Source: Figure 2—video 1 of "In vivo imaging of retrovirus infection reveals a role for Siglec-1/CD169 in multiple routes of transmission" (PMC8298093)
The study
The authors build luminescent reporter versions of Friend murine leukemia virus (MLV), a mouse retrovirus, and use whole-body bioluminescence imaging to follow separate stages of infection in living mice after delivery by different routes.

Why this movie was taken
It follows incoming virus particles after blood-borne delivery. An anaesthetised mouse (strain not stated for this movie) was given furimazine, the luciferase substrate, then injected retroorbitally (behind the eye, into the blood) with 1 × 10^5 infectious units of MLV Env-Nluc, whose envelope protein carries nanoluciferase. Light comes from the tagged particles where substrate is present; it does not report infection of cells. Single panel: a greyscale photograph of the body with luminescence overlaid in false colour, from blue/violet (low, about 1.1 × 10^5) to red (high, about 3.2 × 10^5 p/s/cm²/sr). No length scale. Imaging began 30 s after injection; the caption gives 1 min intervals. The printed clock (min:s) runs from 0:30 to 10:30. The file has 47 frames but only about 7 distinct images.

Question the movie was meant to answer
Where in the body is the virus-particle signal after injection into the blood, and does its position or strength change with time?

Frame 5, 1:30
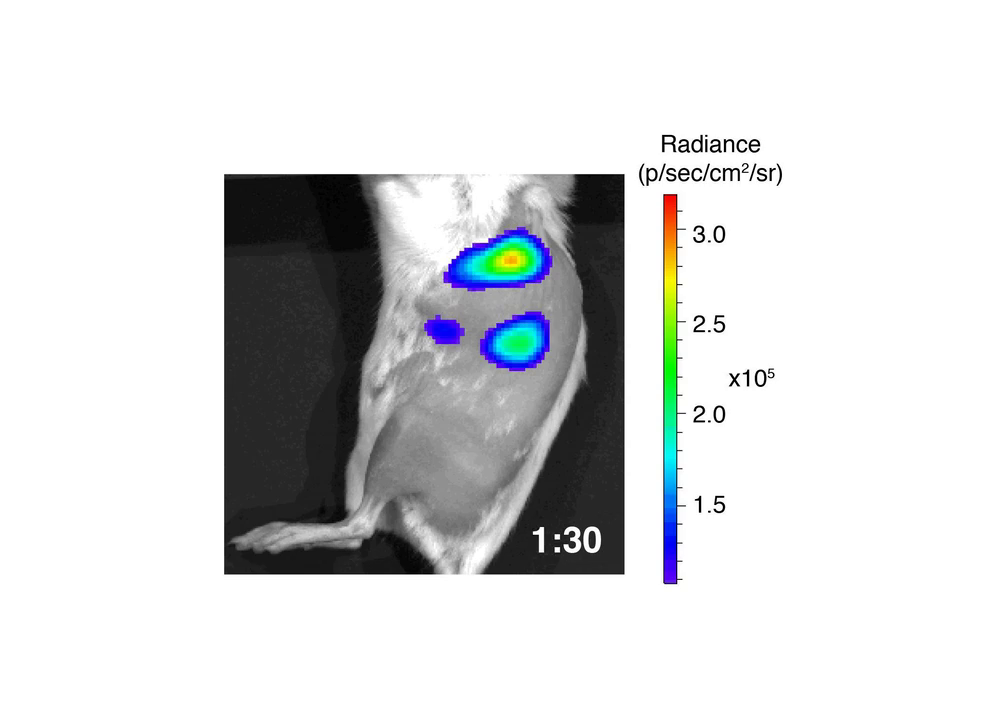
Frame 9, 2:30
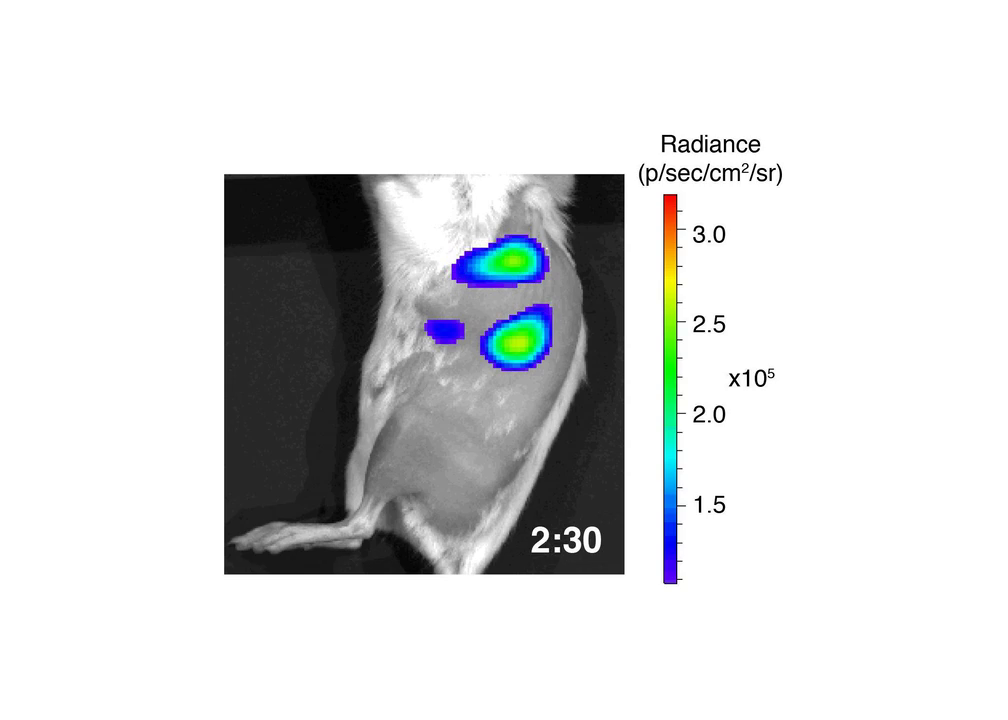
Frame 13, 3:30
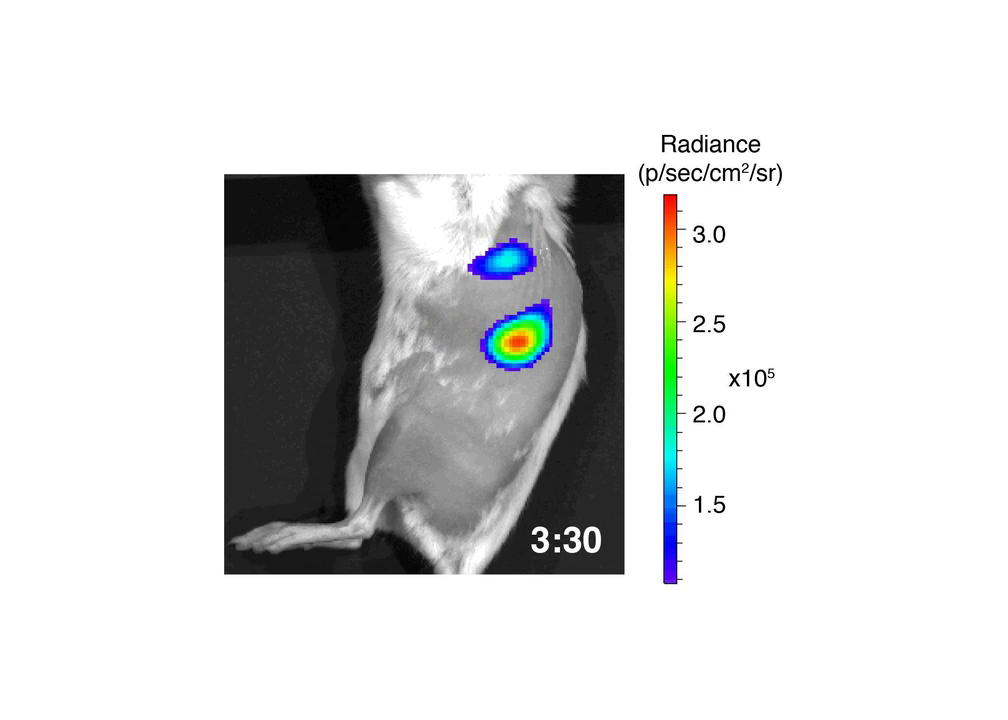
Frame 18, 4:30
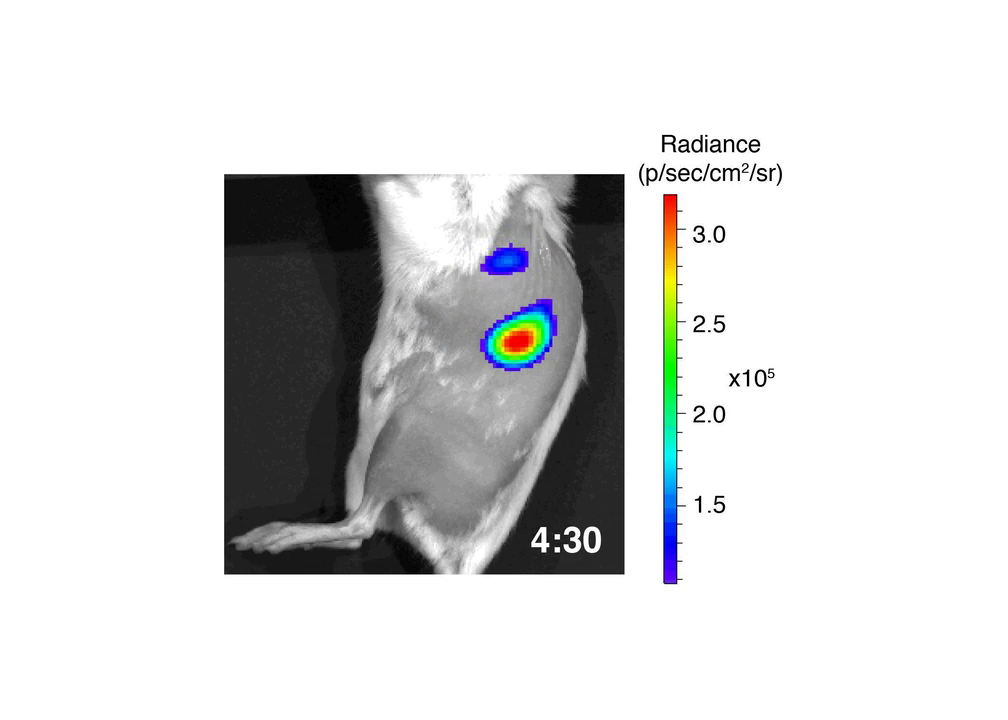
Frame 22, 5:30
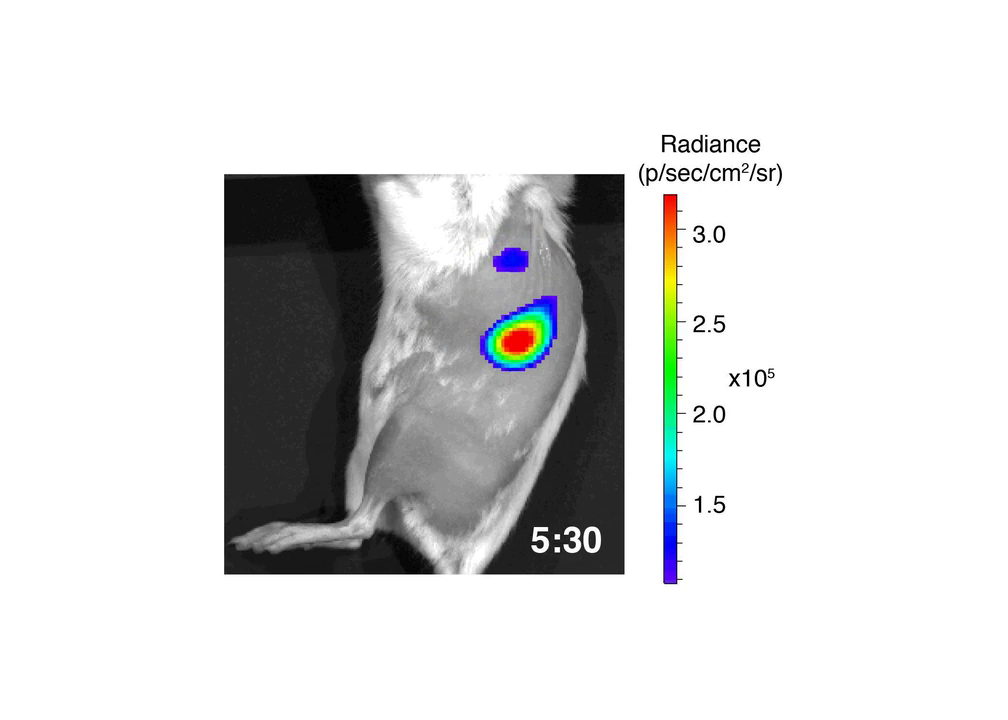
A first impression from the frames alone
Two virus-holding tissues brighten together, then change in opposite directions while staying in place. Seen: from 0:30 to 1:30 both main sources brighten (rib-level peak about 2.1 to 2.8, tailward about 1.5 to 2.1 x10^5). Afterwards the rib-level peak falls to about 1.3 by 5:30, while the tailward peak rises past the top of the scale. Neither source moves. Inference: a body-wide change in furimazine or enzyme activity cannot by itself give opposite signs, so the tissues must differ in particle retention, blood-borne content or local substrate. The likeliest reading is a transient vascular or loosely held pool beside a trapping organ, perhaps spleen. The background says nothing of a second, transient depot.

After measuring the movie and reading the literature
Virus signal fades in liver, stays in spleen
In one filmed mouse, after luminous retrovirus particles enter the blood, a glow near the ribs (liver, by the authors' label) fades within minutes while the glow over the spleen builds and lasts, which the source paper already plots for three mice and discusses.

The tests that would settle the cause cannot be run from this movie: viral counts in dissected organs and blood, and a free-tag or substrate-only control. What follows separates what is seen from what is inferred.

Seen, in 1 of 1 filmed mouse: blood-borne virus particles light two main places on the flank. Both brighten to 1:30. Then the headward peak falls from 2.8 to 1.1 x10^5 by 6:30, while an unclipped rim point of the tailward source rises from 1.7 to 2.6. The signs are opposite in 5 of 5 intervals, and the ratio drops from 1.65 to 0.42. The body is nearly still. The file has eleven images, and the later ones show that the tailward source also fades after 6:30.

A uniform loss of substrate cannot give opposite signs, so the first reader's logic holds. A general decline can still lie on top.

The paper already has this. It calls the sources liver and spleen, says virus accumulated in spleen after passing through the liver, and cites this movie. Figure 2B plots the crossing for the mean of three mice, and the Discussion proposes lower CD169 on Kupffer cells. The reader's 'transient pool beside a trapping organ, perhaps spleen' is the same account with the pool unnamed. Nothing of the observation is new.

What went against that account: both sources are lit at 0:30 and rise together, so a sequence of passage is not seen. In Figure 2B, read by eye, liver loses 1.58x10^6 p/s from 1:30 to 7:30 while spleen gains 0.17x10^6, and the total falls from 3.23 to 1.83. Light from different organs is not a particle count, so transfer is neither shown nor refuted. HIV-like particles by the same route were about 80% in liver and under 2% in spleen at 10 min, with other particles, dose and readout.

The substrate re-injection shows that spleen-region signal returns. It does not show an empty liver, because the mouse was re-posed and the enlarged blob reaches headward. That mouse is also over 30-fold dimmer at 10:30 than this one. I had leaned on this figure too much in my first version.

Untested: organ identity (the authors' label), cause, and mechanism. I put loosely held or blood-borne liver virus beside a trapping spleen at about 55%, liver uptake with loss of tag at 20%, and local substrate effects at 15%.

Verdict: observation confirmed, interpretation partly supported, already in the source paper, low interest.

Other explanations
1. Liver takes particles up and then destroys or hides the tag; fading means uptake, not departure. For: HIV-like particles by the same retro-orbital route were about 80% in liver and under 2% in spleen at 10 min, about 97% gone from blood (PMC5256111). Against: different particle, very large dose (about 10^10) and readout; loss of enzyme light with a half-life of a few minutes would be fast for degradation (inference). Untested here. About 20%.
2. Local substrate supply or breakdown in liver. For: furimazine was given before the virus; the spleen too fades after 6:30 and brightens with new substrate. Against: after new substrate at 30 min no separate headward source is seen. That test is weak: the mouse has been re-posed, the 30:00 blob is larger and lies nearer the head than at 10:30, so a liver part could be merged in it; the display floor is about 6,000. Raised to about 15%. A body-wide decline on top is likely.
3. Shed tagged envelope or free tag cleared separately from particles. For: the tag is in the envelope proline-rich region. Against: tag activity was measured in sedimented virus; no soluble-tag test of the inoculum seen. About 5%.
4. Drift, clipping or display artefact. Against: fixed printed scale, stable photograph, unclipped rim points. Under 2%.
5. Rib-level source partly lung or heart blood rather than liver. For: it is the more headward source. Against: the authors' label and sketch. No anatomy in the movie settles it. This changes the label and can coexist with the leading account.

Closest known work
Nearest is PMC8298093 (source, opened): same movie, organs and contrast; nothing of the observation is left as new.
PMC5256111 (opened): HIV-like particles, same route and time scale, about 80% in liver and under 2% in spleen at 10 min. Differs in particle, dose, readout and in which organ holds the particles.
PMC6331384 (opened passages): CD169 macrophages in spleen capture blood-borne retrovirus; no minute-scale liver signal in passages read.
PMC13667741 (opened passages): nanoluciferase light depends on tissue; flux is not a direct measure between organs. Not the same experiment.
Saunderson et al. 2014 (exosomes, spleen over liver): only through the source paper's citation, not opened.

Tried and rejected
Drift, clipping (unclipped rim points) and repeated images as causes: rejected. A single body-wide scaling: rejected, the source ratio falls from 1.65 to 0.42. Footpad movie as repeat or control: wrong body region. Figure supplement 1 as proof that the liver is empty at 30 min: withdrawn, since the blob could include liver. Sequential passage from the movie alone: not shown, both sources are lit at 0:30. Searches for an earlier minute-scale liver-then-spleen retrovirus movie found none but the source.

